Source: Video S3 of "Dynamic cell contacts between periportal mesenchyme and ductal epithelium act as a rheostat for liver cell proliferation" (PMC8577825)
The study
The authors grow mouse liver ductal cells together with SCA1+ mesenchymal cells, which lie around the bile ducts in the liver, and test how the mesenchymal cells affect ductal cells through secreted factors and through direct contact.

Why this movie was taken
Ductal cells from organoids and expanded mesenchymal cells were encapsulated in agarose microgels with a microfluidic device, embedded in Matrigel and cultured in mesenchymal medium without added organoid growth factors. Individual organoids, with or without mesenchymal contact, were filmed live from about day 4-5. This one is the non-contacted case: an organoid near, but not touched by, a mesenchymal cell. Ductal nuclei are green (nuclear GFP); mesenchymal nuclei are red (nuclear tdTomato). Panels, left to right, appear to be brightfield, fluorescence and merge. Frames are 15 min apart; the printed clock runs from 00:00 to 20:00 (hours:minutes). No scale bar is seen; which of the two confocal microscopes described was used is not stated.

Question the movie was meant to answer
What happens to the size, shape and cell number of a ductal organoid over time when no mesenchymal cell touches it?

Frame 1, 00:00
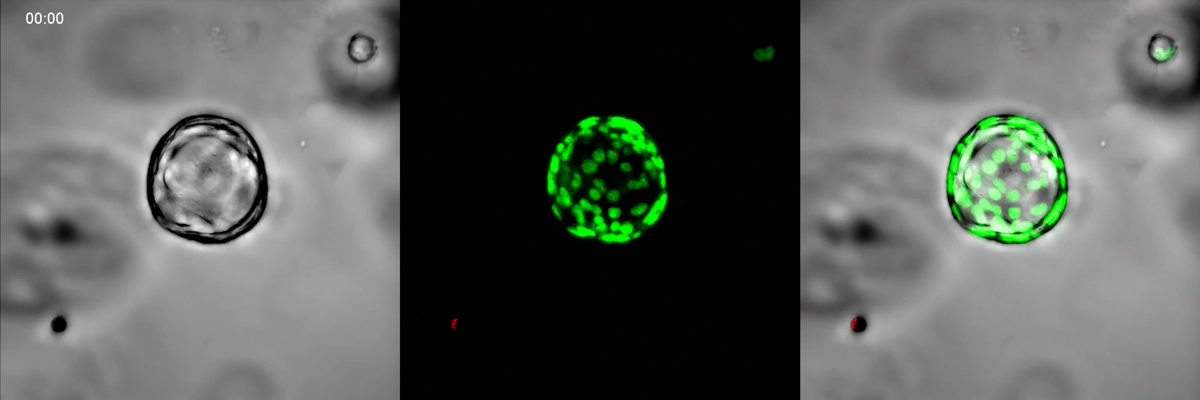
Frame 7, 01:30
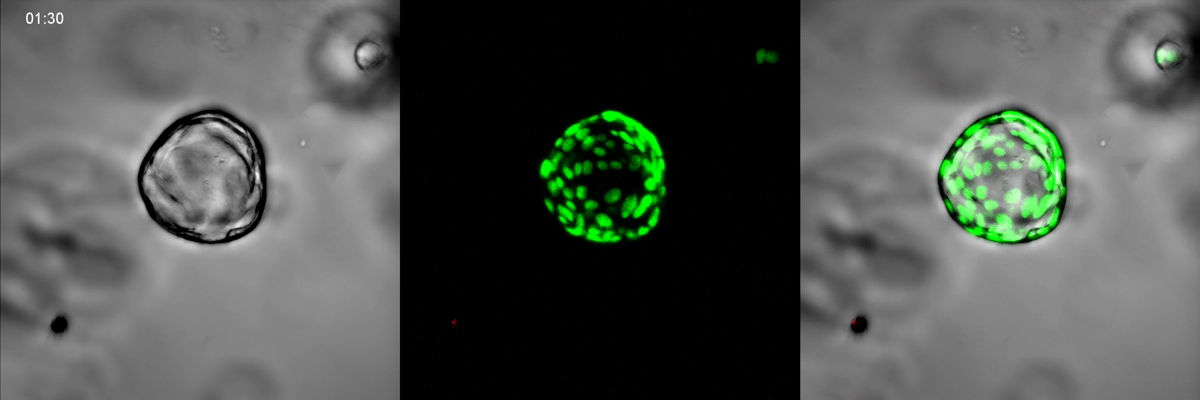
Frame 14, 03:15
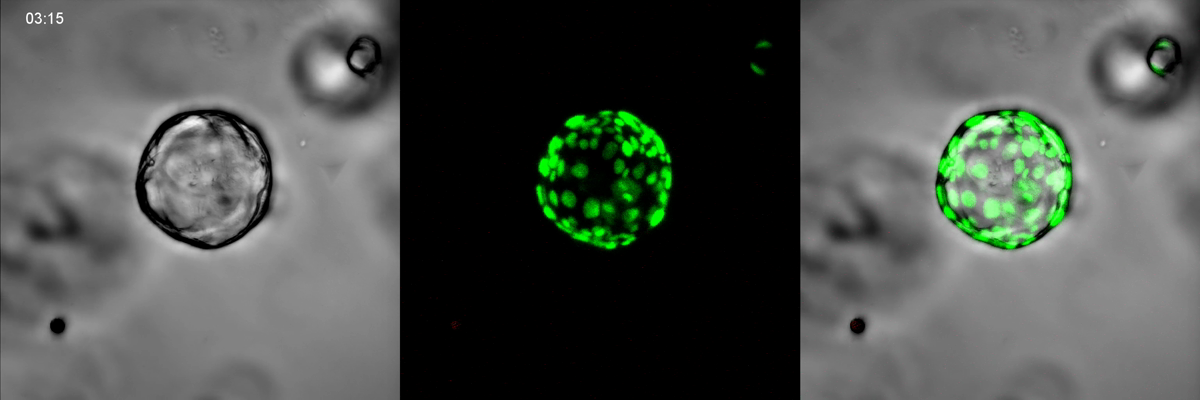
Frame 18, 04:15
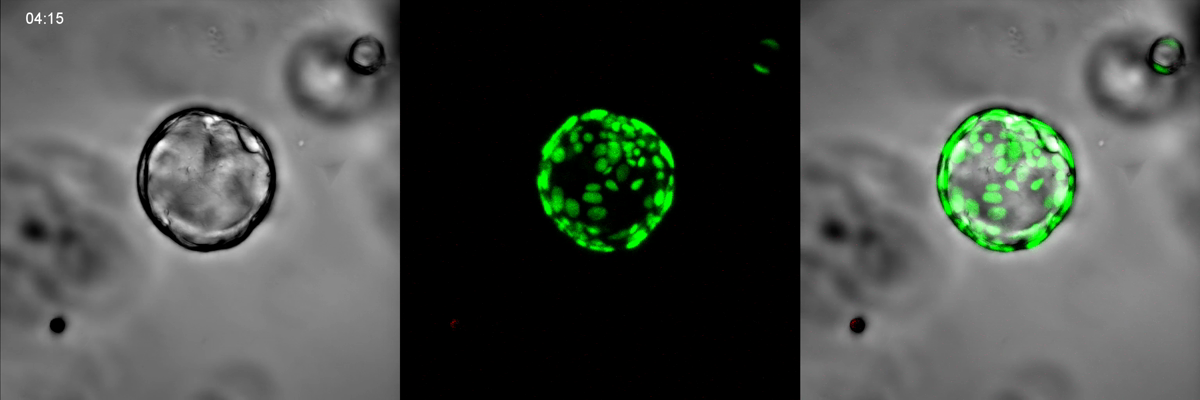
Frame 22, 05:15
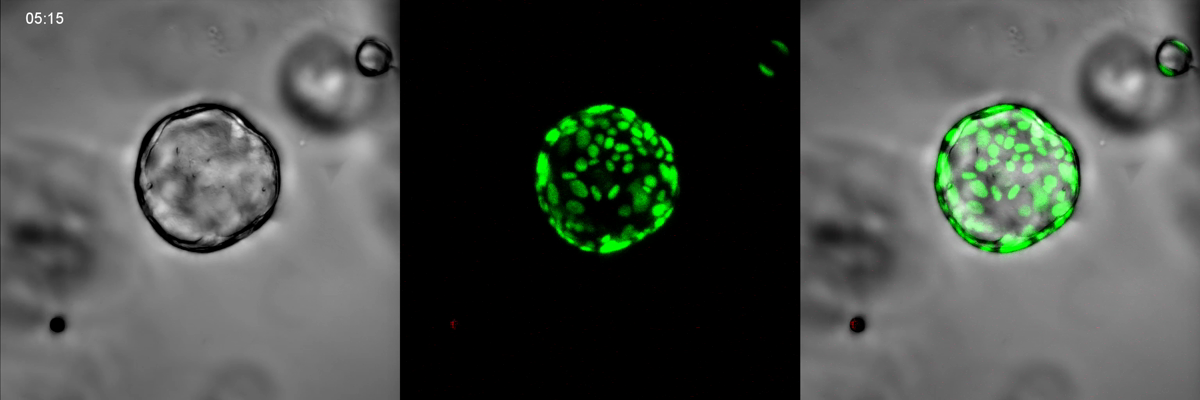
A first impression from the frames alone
The duct wall rotates as one sheet for 20 h, slows, and changes its axis. Frames: rim nuclei circulate in one sense throughout, faster around 03:15-04:15 (nearly 30° per hour by the notes) and slower at the end (about 8-10° per hour). Near-face nuclei first sweep across the cyst, but by about 14:00 central nuclei barely move, so the axis has swung toward the viewer. Surrounding objects do not share the turn. Knowledge: collective rotation is known in other epithelial cysts. It is not mentioned in the background, and this cyst is already inflated and has no visible mesenchymal touch. Inference: the slowing exceeds what a larger radius alone would give at constant crawling speed, so crowding, weaker traction or folds may add drag. Rotation could also affect how long a cell on the wall meets a neighbouring mesenchymal cell.

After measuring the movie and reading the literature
A growing bile-duct cyst spins, tilts and slows
In one film, the whole cell wall of a growing mouse bile-duct organoid turns together inside its gel for 20 hours while its turning axis tilts and its turning slows; this is a known kind of behaviour in hollow organoids.

What could not be tested comes first. No matrix beads, motility markers or inhibitors exist in these films, so neither what drives the turning nor what slows it can be tested. The main result is one cyst in one movie.

That cyst turns. Rim nuclei step clockwise in 80 of 80 intervals, 227 degrees in all. The brightfield texture inside the cyst, a separate channel, agrees in 78 of 80. Texture just outside nets -1.5 degrees. The image or stage is therefore not turning. Nuclei placed on a sphere fit a shared rotation better than its reverse in 16 of 16 windows, and known synthetic turns are recovered. The sheet is not perfectly rigid: the lower rim lags.

The axis starts about 64 degrees from the line of sight, points almost at the viewer at 15-16 hours, then swings away. Near-still central nuclei at frames 57-72 can be seen directly. Exact tilt is inferred, since the film is a projection.

Turning starts near 17 degrees per hour, peaks near 26 and ends near 8. Constant crawling speed on a growing sphere would leave 12 degrees per hour from the start. Surface speed ends at 0.68 of its starting value. But neighbouring windows are correlated, and the trend ranks only third of 16 circular shifts. So slowing is seen; slowing beyond growth is measured but not secure.

The first reader suggested crowding, traction or folds. The one neighbouring cyst has two visible nuclei, yet its pair angle also stops changing late. This weakens crowding without excluding it: the rate is a projected angle, its fastest stretch coincides with the pair tilting out of plane, and it briefly ran backwards.

Other movies do not repeat it clearly. The non-contacted organoid of mmc6 goes 31 one way and 23 the other, with a net of 11.5 degrees, although the same measure recovers the main cyst when shrunk to that size. The contacted organoid of mmc8 drifts counter-clockwise in 15 of 16 late intervals, against my first reading by eye; its outside control drifts the same way while it collapses, so it is undecided. Nothing can be said about mesenchymal contact.

The source paper reports growth and cell number for these films and not rotation. Monolayer rotation in duct-type organoids, including variation between neighbours, is published, and so is random axis reorientation in rotating spheroids. What is left as new is a measured example in normal mouse liver ductal cells. Many tracked organoids, with beads and with light dose and medium varied, would test the brake.

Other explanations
(1) Stage, gel or registration rotation: outside texture nets -1.5 deg over 80 intervals. About 1%.
(2) Passive turning by local gel drag: surroundings do not turn, but no bead marks the interface; untested. About 8%.
(3) Random nuclear motion or mistracking: against it 80/80, brightfield 78/80, shrunken control 80/80. About 1%.
(4) Axis change due to focus or far-wall nuclei: projection, one wall assumed; exact tilt and its sign uncertain. Direct view of still central nuclei and two-lag fits support a real change. About 10-15% for a serious error.
(5) Crowding or folds as the brake (first reader): detected nuclei rose 68 to about 140, which fits; the uncrowded neighbour also slowed, which does not, n = 1. Not excluded. About 25%.
(6) Radius alone plus ordinary speed fluctuation: predicts 12.2 deg/h from the start, measured 8.4; the trend test that respects autocorrelation is weak. About 40%.
(7) Mesenchymal contact changes rotation: cannot be judged. The non-contacted organoid in mmc6 does not turn persistently, and the contacted one in mmc8 is undecided.

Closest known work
Nearest: PMC7903752 (opened). Light-sheet tracking of human cholangiocarcinoma and mouse pancreas organoids shows uniform rotation of the epithelial monolayer; organoids differ in speed and direction, not all rotate, and neighbours can differ. Same: hollow duct-type organoids in matrix, nuclear tracking, heterogeneity. Left as new: normal mouse liver ductal cells cultured near mesenchyme, and a time course of axis and speed during growth, in one cyst. I read passages only, so I cannot say it lacks slowing with growth.
PMC10039078 (opened): rotating spherical tissues; angular velocity fitted over time; axis commonly stable but undergoes random reorientations. So axis change is already published, in another tissue.
PMC6514079 (opened): rotation is the most frequent movement of chick intestinal organoids in Matrigel; neighbours can differ.
PMC12714399 (opened): rotational collective migration as a known epithelial phenotype.
Wang 2013 (mammary acini) and the pancreas-sphere preprint are cited in these papers; not opened.

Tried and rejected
First draft said mmc8 shows no sustained turn by eye; measurement contradicted this (15 of 16 late intervals counter-clockwise), and its outside control was biased too, so that claim is withdrawn and replaced by 'undecided'. Single-interval 3D fits were noisy and replaced by five-interval windows. Mirrored-frame null: 20 intervals, match 0.48-0.64. Top-right organoid of mmc6: rotation measure hit its search limits, discarded. The fixed crop of mmc6 cut off the organoid, redone in a check. No 3D fit on mmc6 or mmc8: too few nuclei or collapsing shape. The log-log slope of turning on radius (-2.4 +/- 0.5) is not used as evidence, since time and radius are confounded and windows autocorrelated. No micrometre speeds: no scale bar.

